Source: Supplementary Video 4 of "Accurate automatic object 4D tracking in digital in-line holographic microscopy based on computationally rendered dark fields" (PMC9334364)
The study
The authors present DarkTrack, an algorithm that locates objects in x, y and z from single in-line (Gabor) holograms, using computed dark-field volumes, and links the positions over time. They test it on simulated microbeads and on live human and goat spermatozoa.

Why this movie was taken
It is the goat sperm experiment, a dense sample recorded with a lensless set-up and used as a demanding test. No label or stain is used. Top left: input hologram (grey), in which defocused objects give ring-like fringes. Top middle: "CR at Z = 0 µm", the classical reconstruction at one plane. Top right: "EDOF", the computed extended-depth-of-focus image combining each detected object's dark-field signal from its own focal plane. Red in both is display colour, not fluorescence. Bottom: 3D plot of reconstructed positions; colours appear to distinguish individual tracks, with thin vertical lines down to the plot floor. Axes are in µm (x and y to about 450, z about -75 to 75). A counter runs to 50 frames; the frame interval is not given.

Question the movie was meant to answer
Where are the spermatozoa in 3D in each hologram, and what paths do they follow over the sequence?

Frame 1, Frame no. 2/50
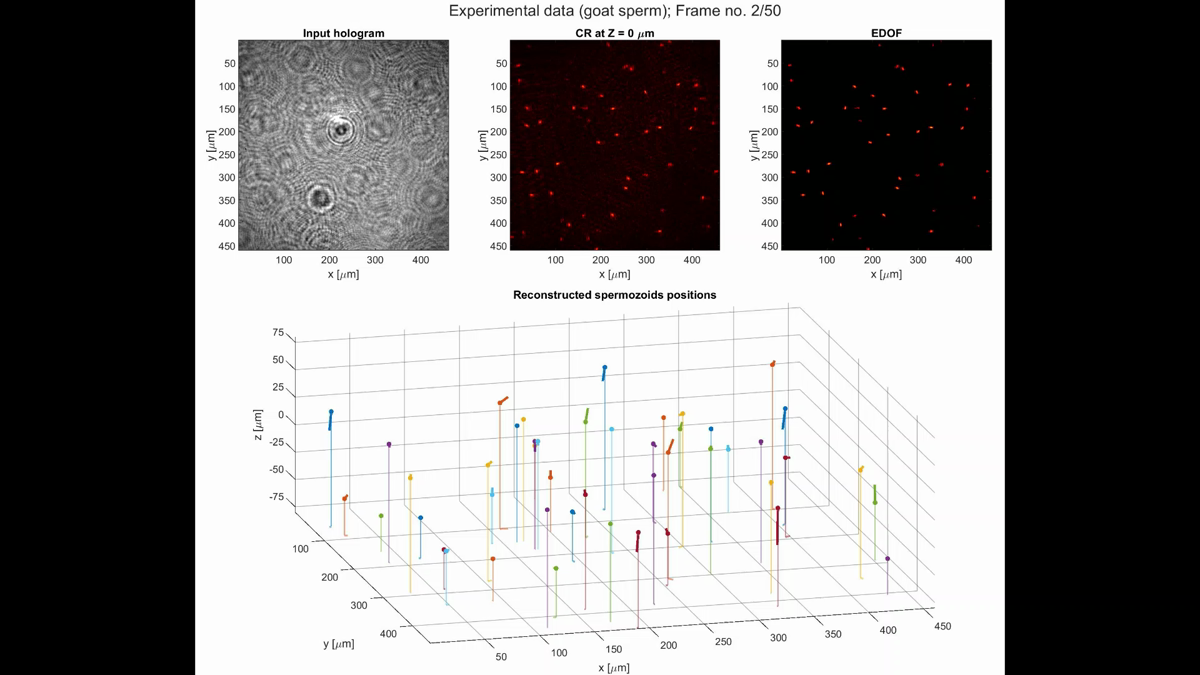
These are live goat spermatozoa swimming through a volume of fluid. Each cell has a dense, flattened head carrying the DNA, a midpiece packed with mitochondria, and a flagellum whose dynein motors use ATP to slide microtubules and send bending waves toward the tip, pushing the cell head-first. Sperm from other mammals roll as they swim, so their heads often weave around the average path. The experiment asks where each cell is in depth and what course it takes, which a conventional microscope with a shallow focus would miss.

At this moment roughly forty cells are dispersed singly through much of the 150 µm depth, with no large clumps. Each appears as a compact spot, probably its strongly scattering head; the thin flagella are not resolved, so motility must be inferred from displacement. Overlapping fringes in the hologram reflect this crowding across depths.

Only one step of movement is available. Some cells have barely shifted, while others show short tracks, several of them mainly vertical. With such small sideways shifts, those vertical steps may partly be depth error, which is typically larger than lateral error in in-line holography. It is too early to separate progressive swimmers from weakly motile or immotile cells.

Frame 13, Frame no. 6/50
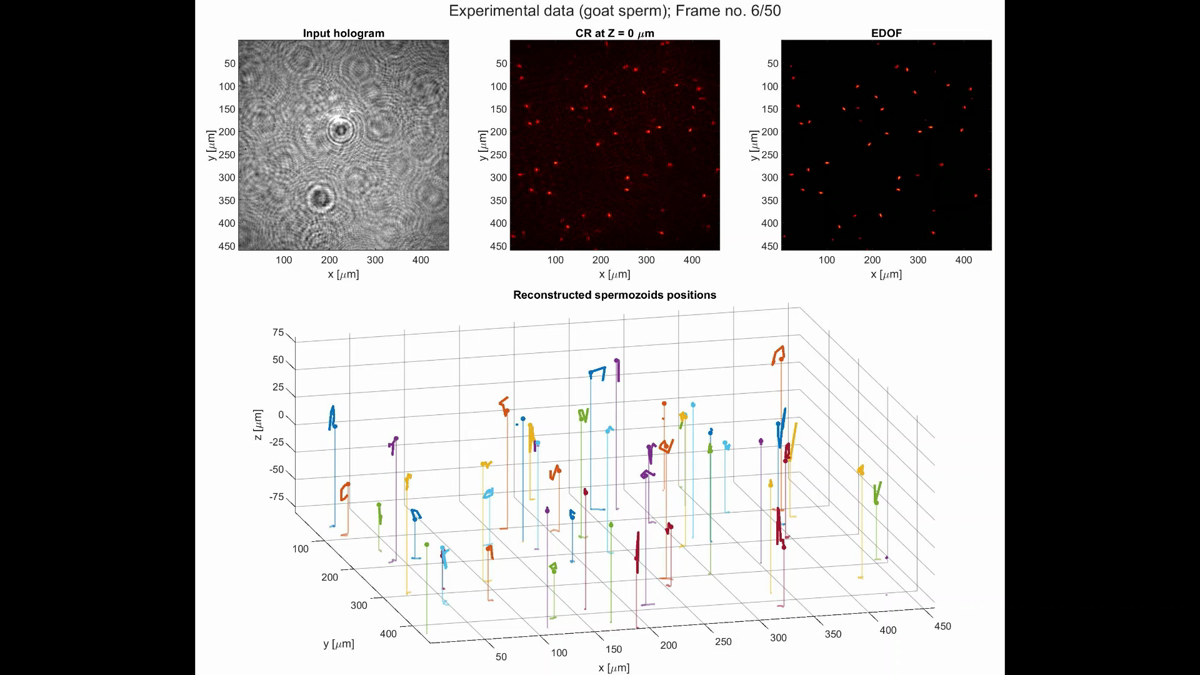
Most of the sperm turn out to be moving, and a minority hold their place. Over these four steps the moving heads shift roughly 3 to 8 µm sideways, the fastest about 11 µm, while about ten others stay within a micrometre. Neighbours head in different directions, which argues against bulk flow and for active swimming, so flagella are probably beating in most cells.

Few paths are straight so far: many cells trace hooks, zigzags or small loops. Head yaw and rolling driven by the beating flagellum would produce such deviations, but the unknown frame interval prevents matching them to beats per second. The largest swings run up and down and soon reverse, strengthening the earlier suspicion that depth error contributes.

A halted track is not proof that a cell has stopped. Near the top of the volume, a moving sperm (near x 270, y 62 µm) passes about 15 to 20 µm from a still one. Its track hops onto the still head at frame 3, and a new track picks up the swimmer at frame 4, although both heads stay visible throughout.

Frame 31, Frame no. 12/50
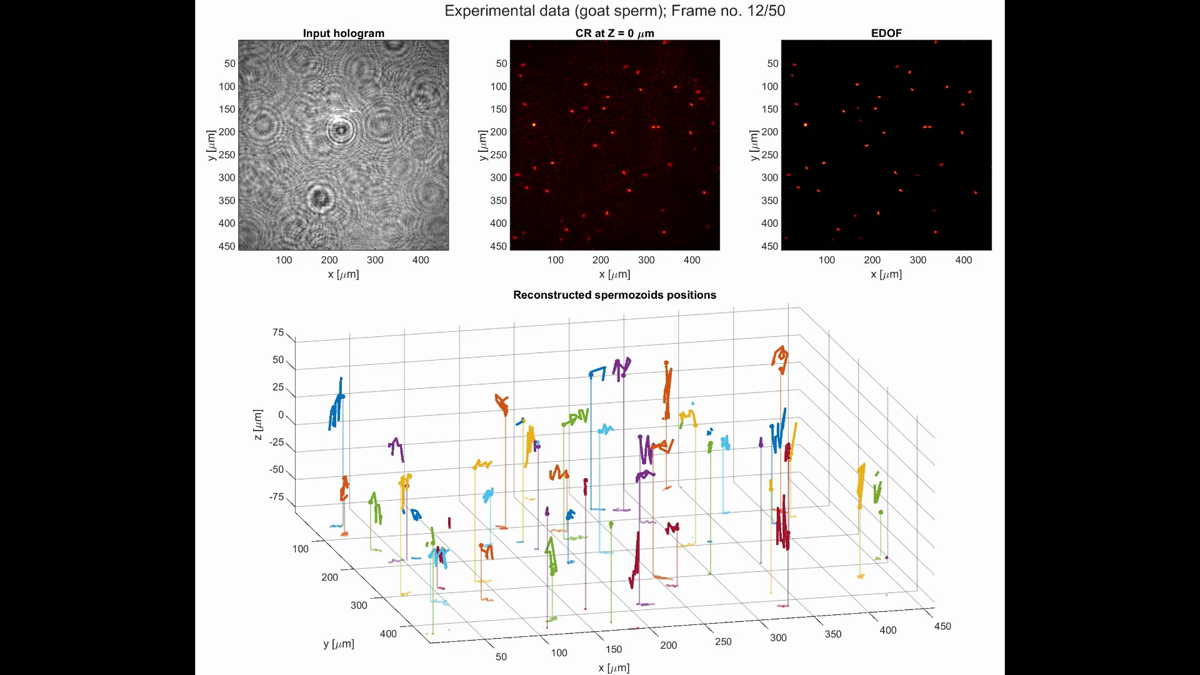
Most of the sperm are now making net headway while their heads swing about the path. Paths that were hooks or single bends have grown into repeated zigzags that have carried about thirty heads some 8 to 17 µm since frame 2, as expected of a head rocked by its own beating flagellum.

The vertical swings probably have another cause. Some span 40 µm or more with little sideways travel, whereas the head's lateral amplitude averages about 7 µm in ram and 10 µm in bull sperm (PMC6199306). In two well-separated tracks they recur every four to five steps, much like the sideways zigzag, so depth may be misjudged differently at each phase of the beat. A cell truly swimming up or down cannot be excluded.

Two sperm that were about 15 µm apart laterally (near x 50, y 180 µm) now overlap as one brighter spot. Before they met, their estimated depths were some 70 µm apart, so they are probably crossing at different levels without contact. One track ends close by as another point appears, making identities uncertain. Other cells still barely shift, so motility remains mixed.

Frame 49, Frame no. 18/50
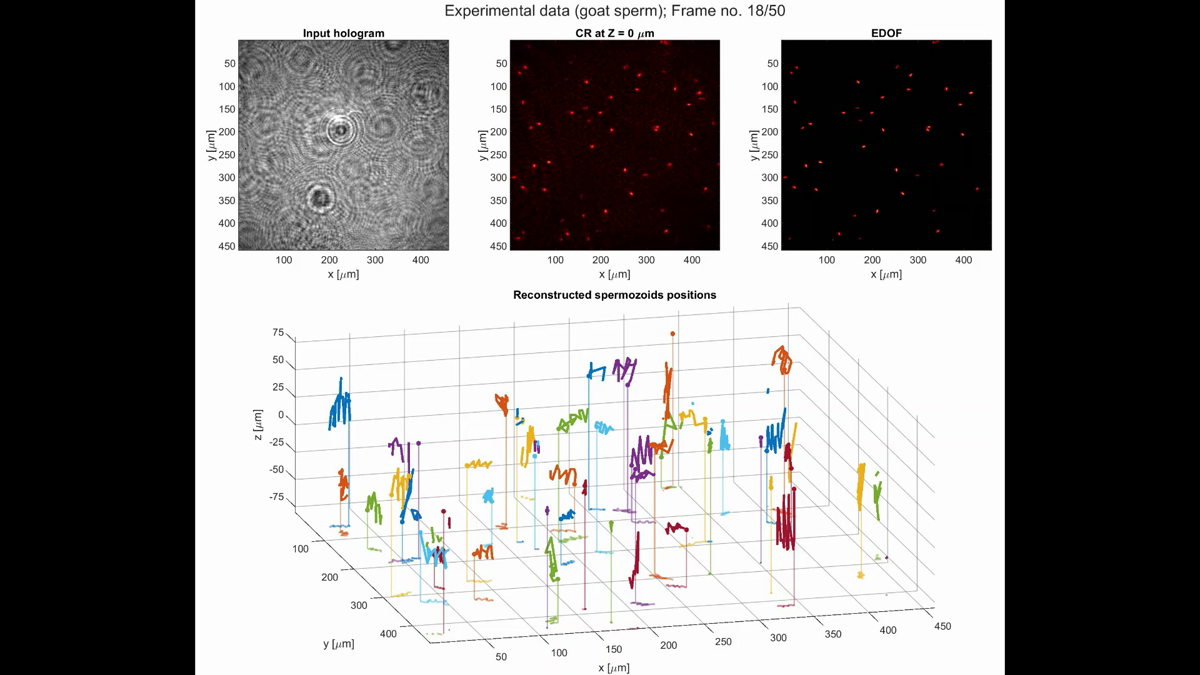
The crossing pair has come apart, as two free-swimming cells should. The single bright spot near x 50, y 180 µm resolves into two at frame 13. The heads hover about 6 to 12 µm apart, nearly merge again at frame 16 as they swing, then open to about 19 µm. That supports a brief passage at different depths and argues against lasting head-to-head attachment. A new track starts here, so which cell is which remains uncertain.

Most other sperm keep their pace, with heads shifting roughly 4 to 9 µm sideways over six steps, the fastest about 12 µm. Their zigzags add new strokes while advancing, consistent with sustained flagellar propulsion. In a tall track near x 340, y 418 µm the depth swings about 50 µm and repeats about every five steps, the same period as that head's sideways swing. A flattened head rolling face-on then edge-on could alter its scattering and bias the depth estimate in this way.

One cell near x 425, y 330 µm builds a tall column in the plot yet swims about 9 µm toward lower y; the viewing angle hides that travel. An isolated point at the top of the volume lies within about 5 µm of the low-y border, where heads are visible, so it is probably a real cell that is detected only intermittently.

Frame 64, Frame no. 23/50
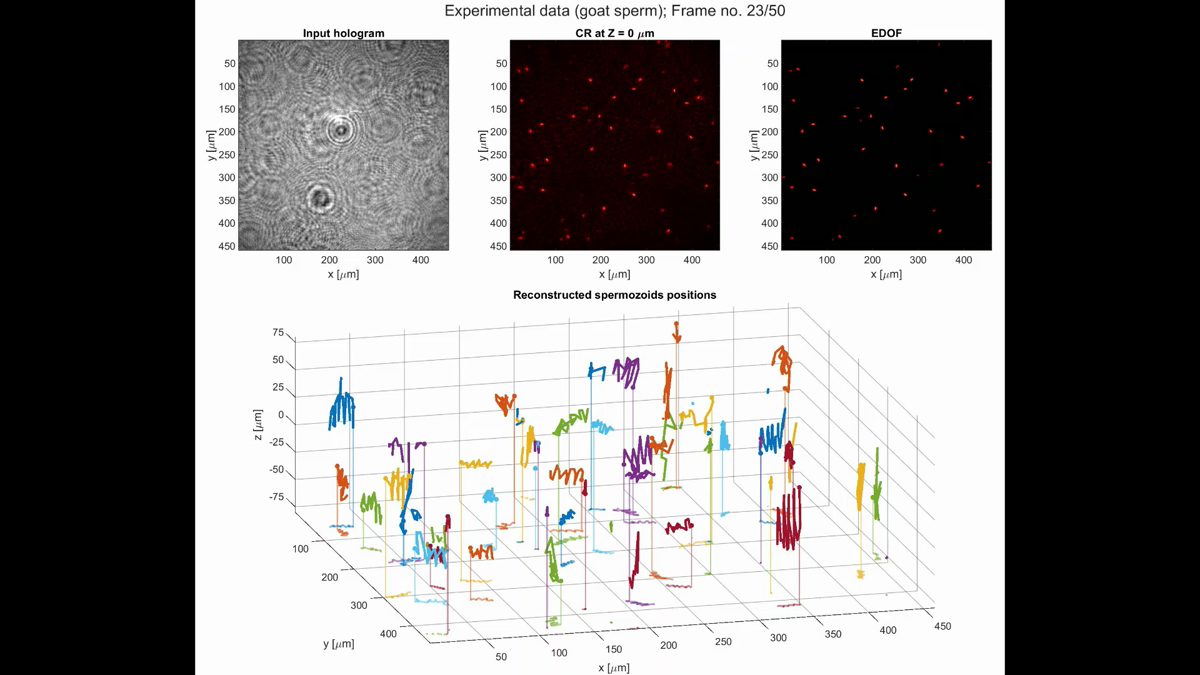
The motile sperm keep much the same pace, which fits flagella that are still beating. Moving heads shift about 4 to 8 µm sideways over these five steps in differing directions, while about ten others barely shift, so the sample remains mixed. The cells that crossed earlier keep separating, now about 30 µm apart, further evidence that they did not stick together.

A cell near the far right edge now builds a column tens of micrometres tall beside the one noted earlier. Both are swimming sideways, by about 5 to 6 µm here, mostly toward lower y, which the viewing angle of the plot hides. Their tall columns are therefore probably poor depth estimates of ordinary motile sperm.

The intermittent point at the top of the volume is now linked into a short continuous track, as expected of a real cell. Near x 325, y 190 µm the track of a nearly still head drops out while a moving sperm passes over it in projection, which shows loss of detection and not loss of motility.

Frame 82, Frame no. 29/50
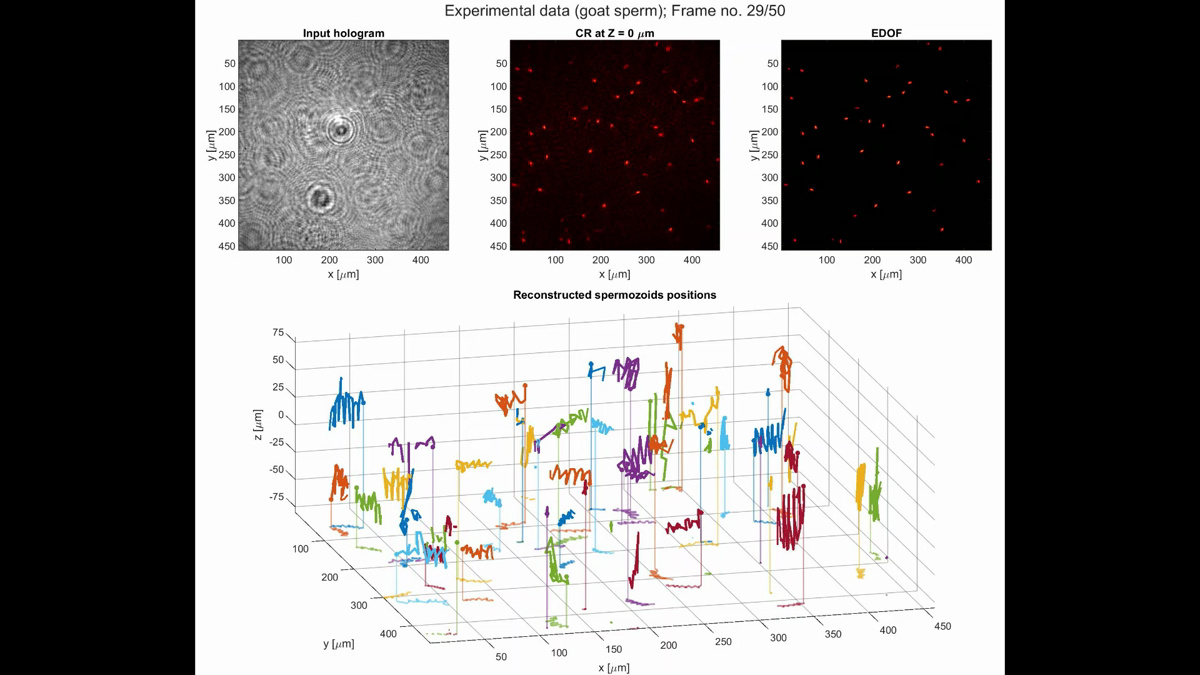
The motile sperm are still swimming at about the same pace, so flagellar drive has neither surged nor faded visibly. Moving heads advance roughly 5 to 10 µm over six steps, the fastest about 14 µm, in differing directions. One near the left edge keeps heading toward lower x, while others add zigzags toward higher x. The two cells behind the far-right columns move with the rest, by about 10 and 6 µm, mainly toward lower y.

Near x 325, y 200 µm, where one head spot was seen before, two now lie about 20 µm apart. The nearly still head is detected again at its old place and the moving one has swum on, so a motile sperm has passed a stationary or very weakly motile one.

The track of a faint still head near x 173, y 176 µm jumps about 20 µm in a single step at frame 25, landing on a motile head passing nearby. Moving heads cover only a few micrometres per step, so this is a mislink and not a burst of swimming. The cell at the top of the volume remains tracked, further support that it is real.

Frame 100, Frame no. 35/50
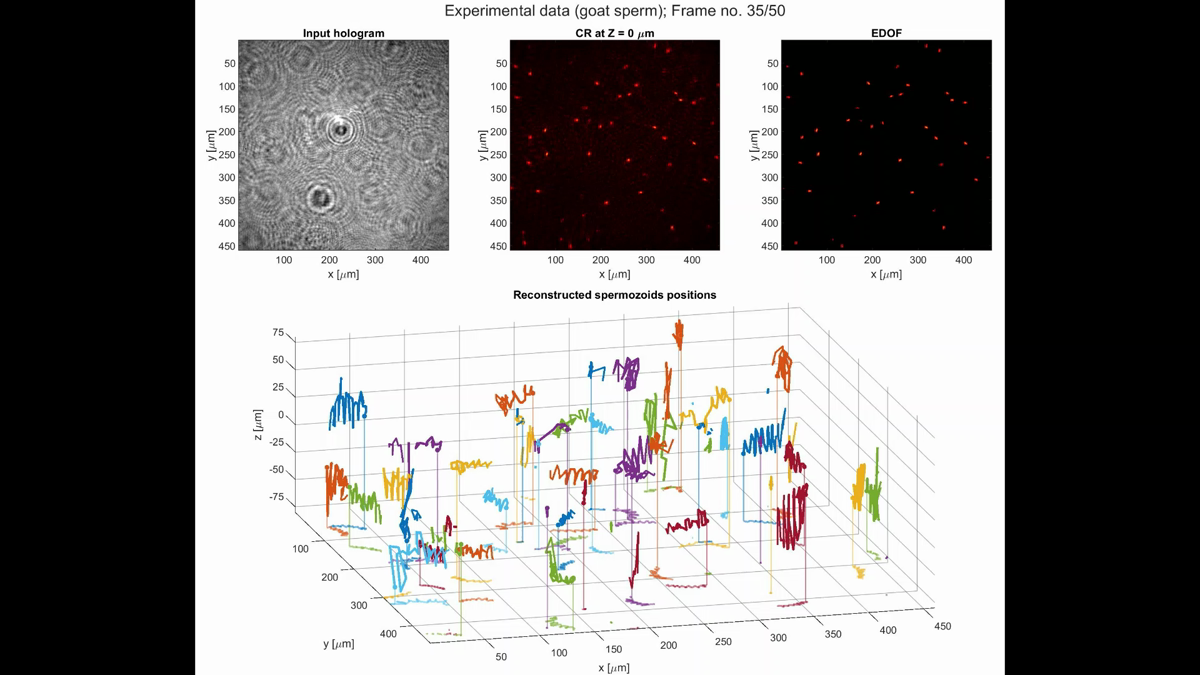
The motile sperm are still making headway, with no visible change in pace, so their flagella are probably still beating steadily. Over these six steps moving heads shift about 5 to 8 µm, the fastest about 12 µm, in differing directions. One cell near mid-depth on the high-x side adds zigzags while working toward lower x, and the left-edge cell keeps its earlier course.

The pair near x 325, y 200 µm has opened from about 20 to over 30 µm. One head hardly shifts while the other does most of the travelling, as expected when a motile cell has swum past a slow or immotile one.

One fast sperm has reached the low-x border (within about 10 µm, near y 320 µm). There its estimated depth swings by 30 µm or more while its head swings several micrometres sideways. Its fringe pattern is cut off by the edge of the hologram, so poor depth localisation is more likely than a sudden dive.

The mislinked track keeps gaining short strokes as it follows the motile head, consistent with its identity having switched to that cell.

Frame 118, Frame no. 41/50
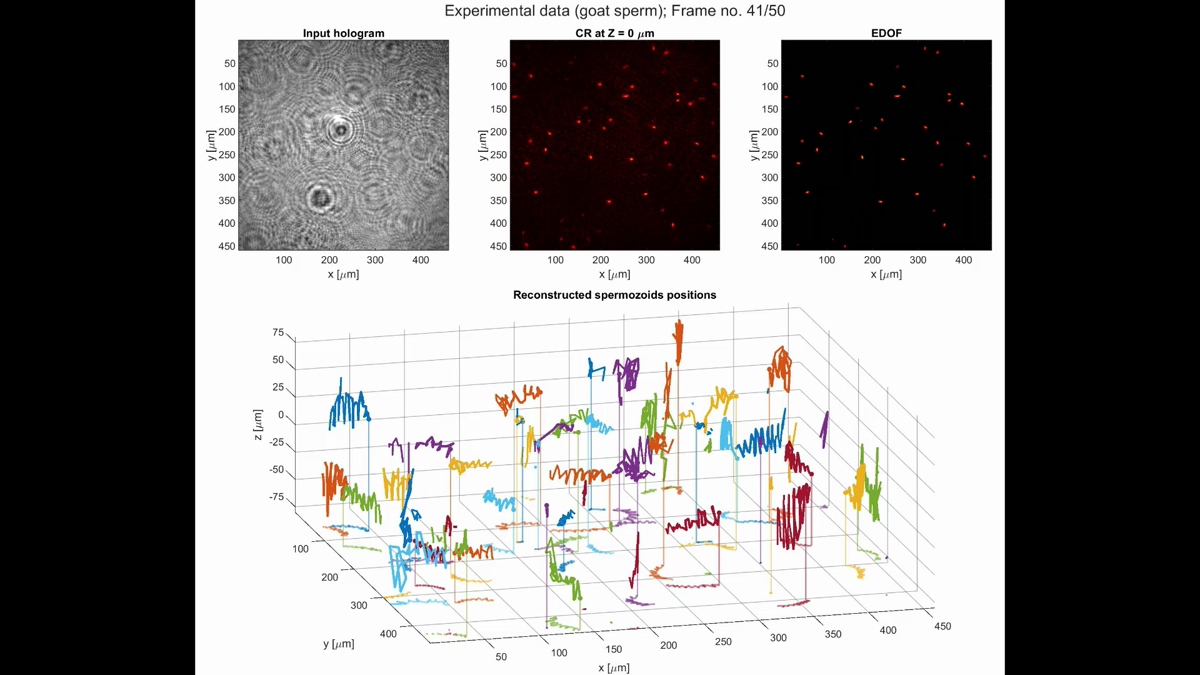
The motile sperm keep swimming at about the same pace, with heads shifting roughly 5 to 10 µm over six steps, the fastest about 12 µm, in differing directions, so their flagella are probably still beating. Near x 260, y 120 µm, two heads that were about 20 µm apart have now merged into one brighter spot. They are overlapping in projection, but the view along depth does not show contact. Near x 80 µm, two others approach from about 50 to 37 µm, one toward higher y and the other toward lower y, as independent swimmers would.

The two sperm behind the far-right columns each move about 7 µm, now more toward lower x, so their travel shows in the plot. They are motile cells whose depth is poorly determined.

At the far right a point appears close to the high-x border and is then linked into a short, mainly vertical track. The head itself moves about 8 µm inward from the border, so it is probably a cell entering the field, and its climb is not good evidence of vertical swimming.

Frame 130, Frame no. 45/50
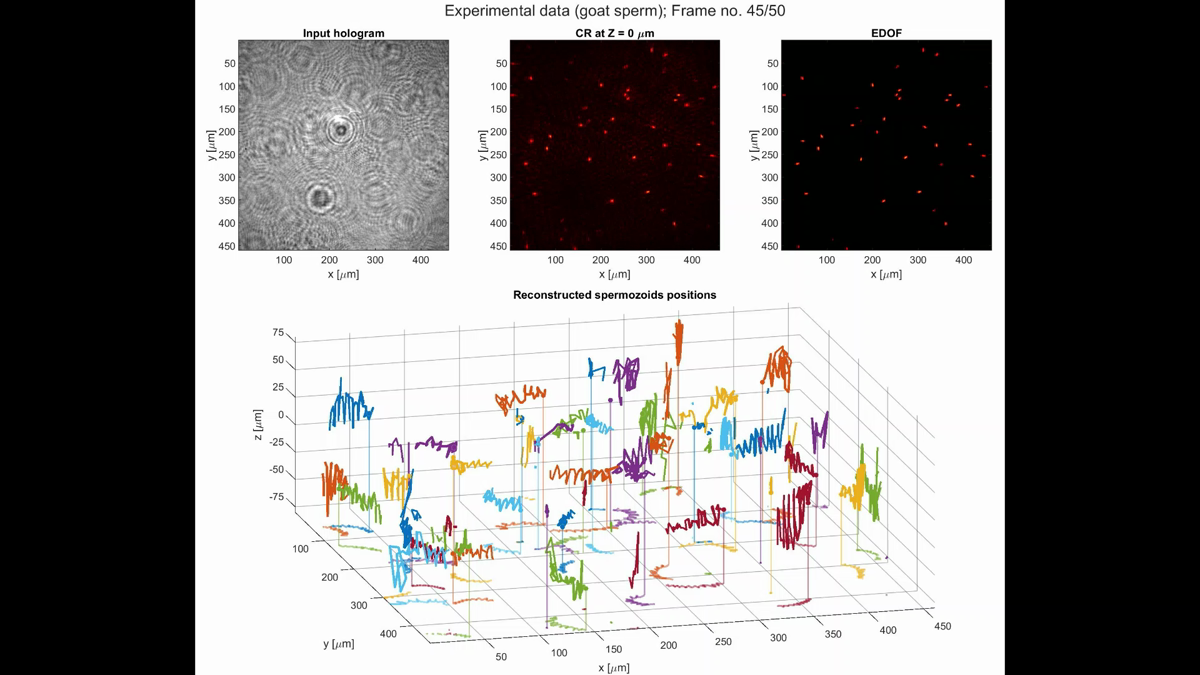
The motile sperm keep their pace, with moving heads shifting roughly 3 to 8 µm over four steps, the fastest about 13 µm, in differing directions, again consistent with flagella that go on beating without a marked change in drive.

The two heads that had merged near x 260, y 120 µm stay as one spot until frame 43 and come apart at frame 44, now about 9 µm apart. A third has moved in from about 25 to 11 µm away, leaving three within a small area. The pair therefore shows no sign of sticking, as in the earlier crossing, although which cell left in which direction is unclear. Near x 80 µm the approaching pair narrows further, from about 37 to 27 µm, so these cells have not yet met.

The newly tracked cell at the far right adds several up-and-down strokes with only about 6 µm of sideways travel. This reversal weakens any reading of its initial climb as swimming and fits depth error. Cells that had been nearly stationary remain so, leaving motility mixed.

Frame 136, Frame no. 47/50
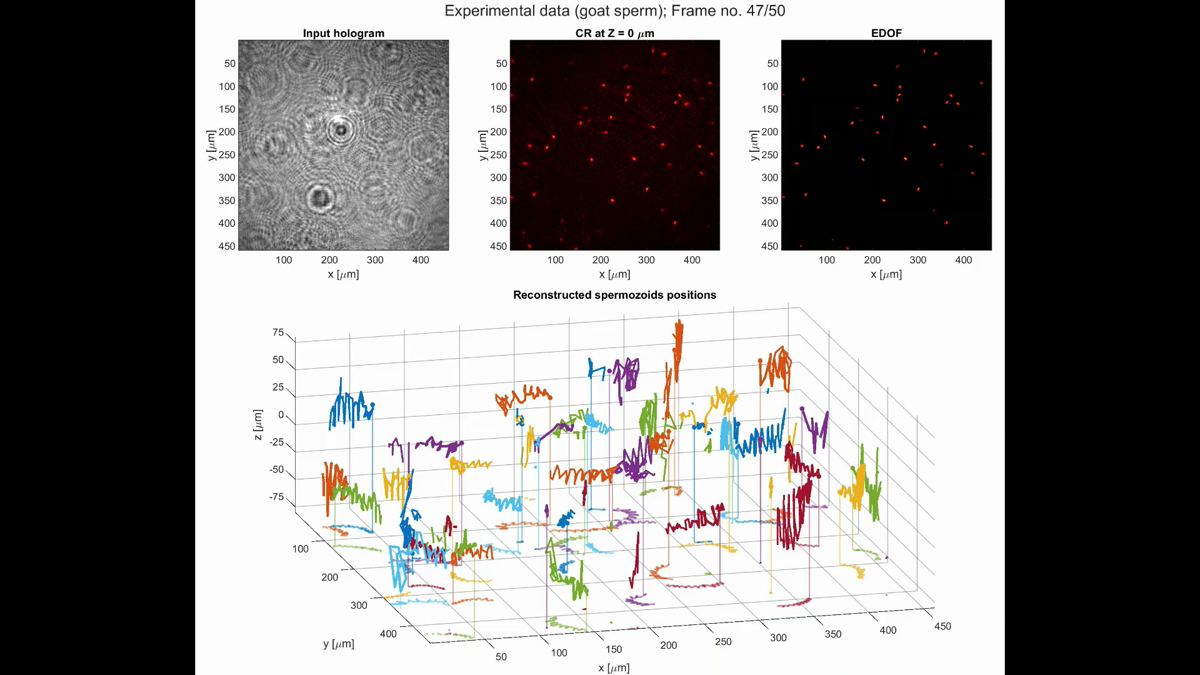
The motile sperm keep swimming, but over only two steps the swing of the head counts as much as its progress, so their shifts vary from about 1 to 14 µm. Near the low-x side, one head travels about 11 µm toward higher y, while four neighbours within about 40 to 120 µm shift by only about 2 µm. Those neighbours are swimmers too and have been advancing all along, so they are probably at a different phase of their zigzag. The mismatch still argues against bulk flow, which would have carried them all.

The three crowded cells near x 260, y 120 µm are spreading. One heads toward lower y, widening its gap from about 11 to 17 µm, which again argues against attachment.

The pair near x 80 µm holds at roughly 27 µm. One head shifts about 7 µm toward higher x while the other hardly moves, a step no larger than a normal head swing.

A spot shows at the low-x edge near y 345 µm. One was also there briefly at frames 42 and 43, and a sperm had reached this border by frame 38, so it may be that cell slipping in and out of view. The far-right cell moves about 14 µm inward while gaining another tall stroke, so it swims laterally even though its depth swing is best explained by error.

